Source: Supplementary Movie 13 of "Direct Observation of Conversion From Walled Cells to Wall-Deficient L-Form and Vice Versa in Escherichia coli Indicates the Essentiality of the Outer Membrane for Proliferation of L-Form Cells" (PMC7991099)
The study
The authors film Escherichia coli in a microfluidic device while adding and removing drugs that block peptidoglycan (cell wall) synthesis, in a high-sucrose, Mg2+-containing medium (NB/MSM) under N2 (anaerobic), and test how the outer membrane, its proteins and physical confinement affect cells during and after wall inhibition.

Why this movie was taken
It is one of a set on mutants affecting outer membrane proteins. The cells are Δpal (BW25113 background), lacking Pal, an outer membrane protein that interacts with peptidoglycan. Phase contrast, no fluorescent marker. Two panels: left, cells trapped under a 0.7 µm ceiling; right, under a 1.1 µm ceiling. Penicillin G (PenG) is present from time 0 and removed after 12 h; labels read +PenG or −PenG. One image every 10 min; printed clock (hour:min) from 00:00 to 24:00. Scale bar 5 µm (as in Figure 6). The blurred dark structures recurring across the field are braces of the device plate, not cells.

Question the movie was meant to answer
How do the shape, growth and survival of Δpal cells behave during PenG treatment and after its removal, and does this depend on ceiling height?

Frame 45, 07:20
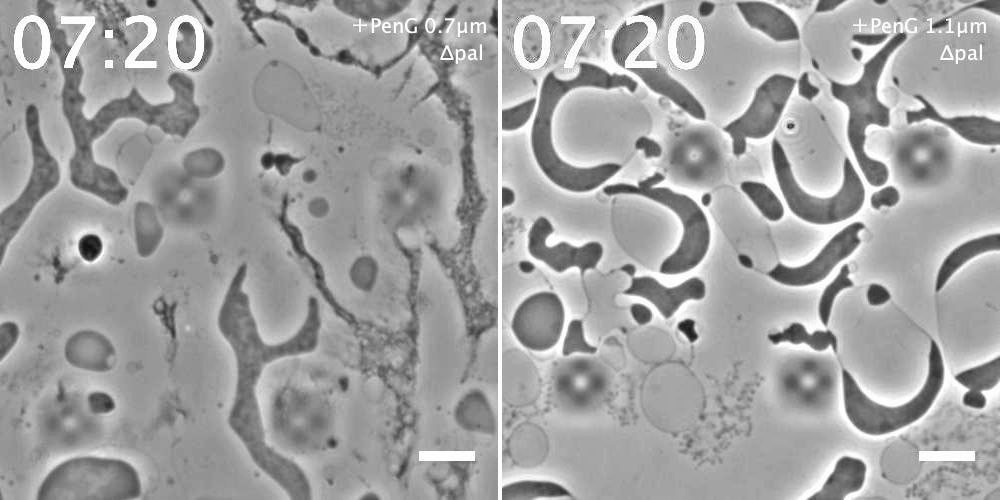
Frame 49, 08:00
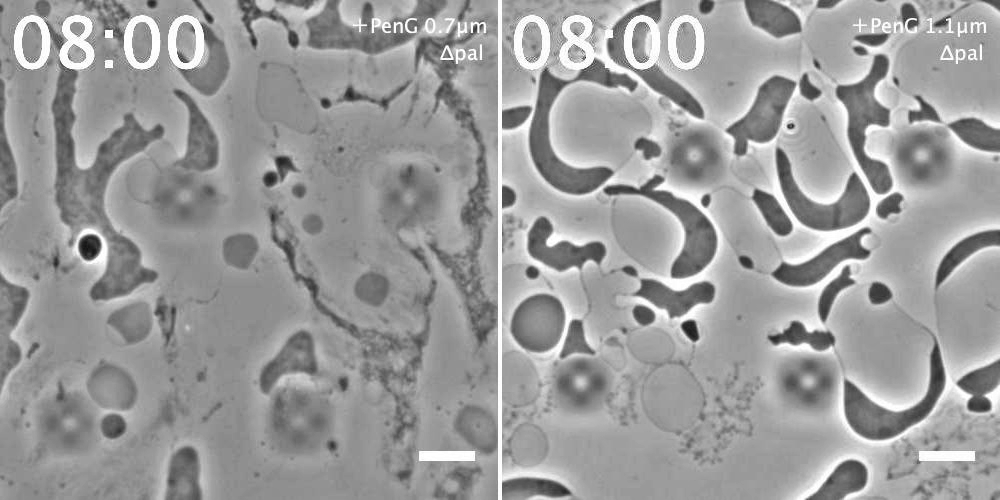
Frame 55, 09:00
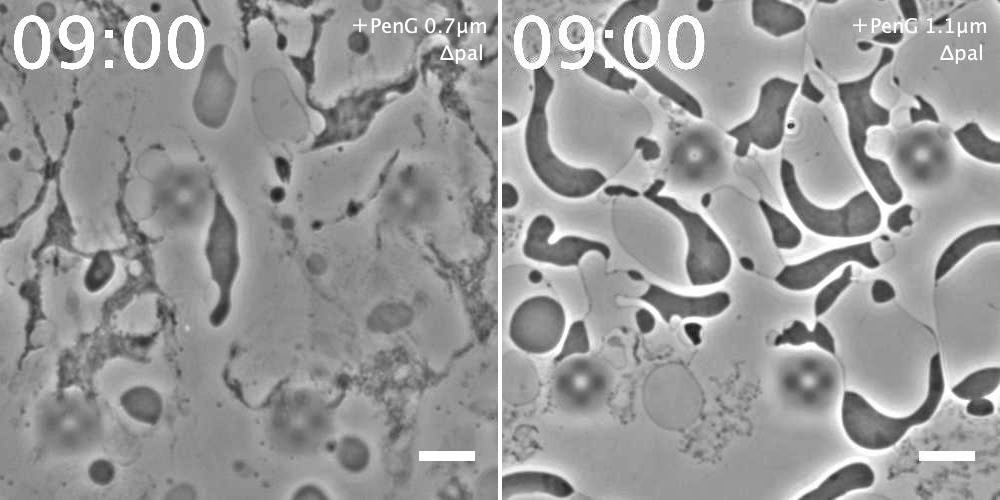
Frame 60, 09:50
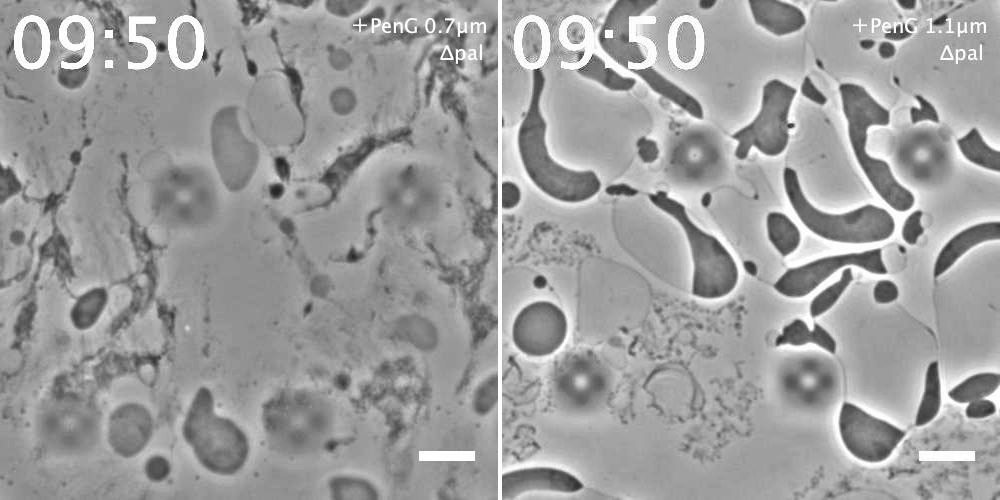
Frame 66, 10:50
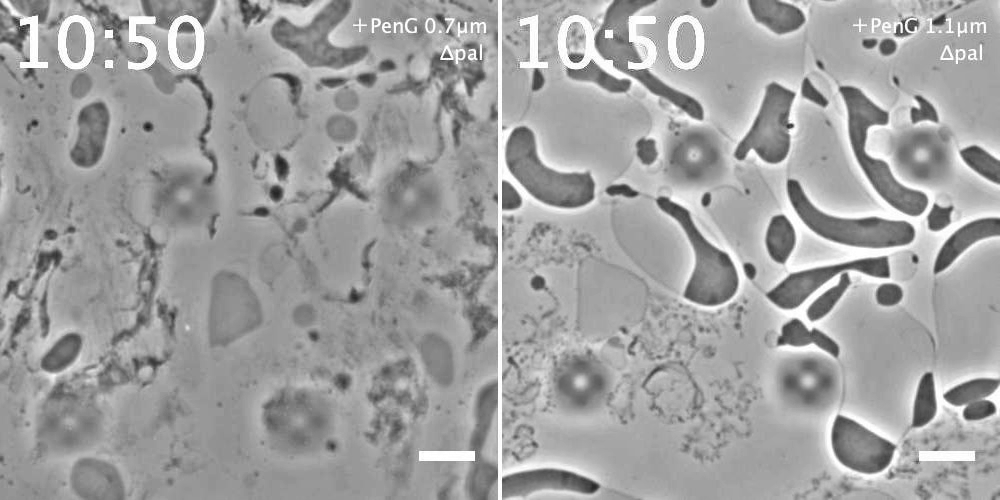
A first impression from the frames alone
Sister cytoplasms separated for about seven hours appear to fuse again after drug removal, then are cut again. The two arm pieces part from the crescent around 07:10-07:20 and stay distinct, touching at most at a point. The gap disappears between 14:10 and 14:20, leaving one flask-shaped body, which gains a slit by 16:20. If real, this is inner-membrane fusion inside a probably shared outer membrane. It would allow cytoplasm and genomes to mix, which walled E. coli does not normally do. A hidden bridge that widened is the main alternative.

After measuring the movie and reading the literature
Separated parts of one bacterium rejoin
In one E. coli lineage recovering from a drug that blocks wall building, pieces of cell body that looked fully separate, probably inside one shared outer skin, became one body again within ten minutes and then split again.

The tests that would prove membrane fusion, mixing of two cytoplasmic labels or bleaching one piece before the gap closes, cannot be run on these phase-contrast movies. What follows is a confirmed change of shape and a preferred, untested mechanism.

One Δpal rod above the lower-right brace swelled under PenG, grew a large periplasm and drew out two arms. Around 07:10-07:20 the arms parted. For 42 frames every path between them crossed a gap of grey value 180-222, against a background of 156-172. At 14:20 the barrier was 105, near the level of cytoplasm, and it stayed there. Area fell by only 5% and grey level hardly changed. The rounded ends became one smooth flask. A notch opened at 15:50 and two bodies were present by 16:40.

The lineage did it again. A block with a bright gap (188-220) rejoined its neighbour at frame 126 (114), and the junction narrowed again within about half an hour. A lobe rejoined at frame 115, but its gap (145-164) never reached background, so that case is weaker. In Movie 2, two wild-type pieces that had been one arc separated after cefsulodin removal and merged at frame 141 (185 to 117).

The counts are small: 2 of 9 panels at 1.1 µm, 1 of 4 other movies, 4 events in all. The screen was tuned on the main event and kept only 1 of 20 hits elsewhere. The numbers of cells at risk were not counted. This cannot say that Pal loss, a drug or drug removal causes rejoining. The wild-type case shows only that Pal loss is not required.

The best reading, about 0.7, is coalescence of inner membranes within a shared envelope. The main rival is an unseen tube that widened. ΔompA cells do show such strands, the two corners sat nose to nose for hours, and the gap dimmed before closing. Against it, no strand is visible here, the gap was wide earlier, and it opened in one frame. A hidden partition is less likely.

The source reports cytoplasm dividing inside an intact outer membrane, not rejoining, in the text read. Figures 6D and 2A skip both moments. The nearest paper opened shows that separate wall-less bacteria can be made to fuse into heterokaryons. What remains is split, rejoin and re-split of sister compartments in one E. coli lineage. My search covered open abstracts only, so I call it a new case of a known kind.

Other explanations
1. Hidden bridge that widened (about 0.2). For: ΔompA pieces stay linked by thin beaded strands for hours; the corners sit nose to nose from about frame 72 and the gap dims before closure; the lobe's gap never reached background. Against: no strand is seen in the main event in frames 45-86, the gap is wide in frames 56-70, and the opening takes one frame.
2. Tight apposition or overlap with an unseen partition (about 0.08). For: phase contrast hides closely apposed membranes, and area fell 5%. Against: no darkening, the rounded ends vanish, and the later slit starts from the brace side.
3. Fusion of two separate cells (about 0.01 here). Against: one ancestral rod.
4. Focus, splice or compression artefact (about 0.01). Against: focus unchanged, neighbours unchanged, state persists for 9 frames.
Pal loss is not required, by 1 WT + Cef event; whether it raises the frequency cannot be told.

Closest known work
PMC9430406 (opened, keyword passages): fusion of genetically distinct wall-less L-forms gives viable heterokaryons. Same: wall-less bacterial cells fuse. Differs: separate cells, promoted by centrifugation, PEG or lipopeptides, about 1.5 in 10^5, scored by selection.
PMC7991099 (source, opened): same cells; reports division of cytoplasm inside an outer membrane, the opposite direction.
PMC5123018 (Listeria L-forms; abstract opening only): vesicles and pearling with transient links, relevant to the bridge rival.
PMC6463199 and PMC6078950 (abstract openings only): E. coli giant protoplasts revert to rods; E. coli protoplasts fused to artificial bilayers.
Left as new: split, rejoin and re-split of sister compartments of one E. coli lineage during wall recovery, seen without labels. Searches cover open titles and abstracts only.

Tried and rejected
First version of the screen found nothing, not even the known event; rewritten until it did, so it was tuned on that event. The block's first trace (145 at frame 126) was limited by a badly placed seed; redone in a check. The lobe's first trace was also badly seeded and redone in a check. Rejected: ΔompA crescent closing towards a ring; ΔompA strand-linked pieces; ΔompA frame 110, two dark bodies collapsing; main frame 113, touching bodies; Cef frame 131, narrow contact; early hits in Cef, PenG and Fos at 0.7 µm, which are touching walled cells or dying and converting cells; Δpal, ΔompA and lppΔK58 hits at 0.7 µm, moving or touching cells.

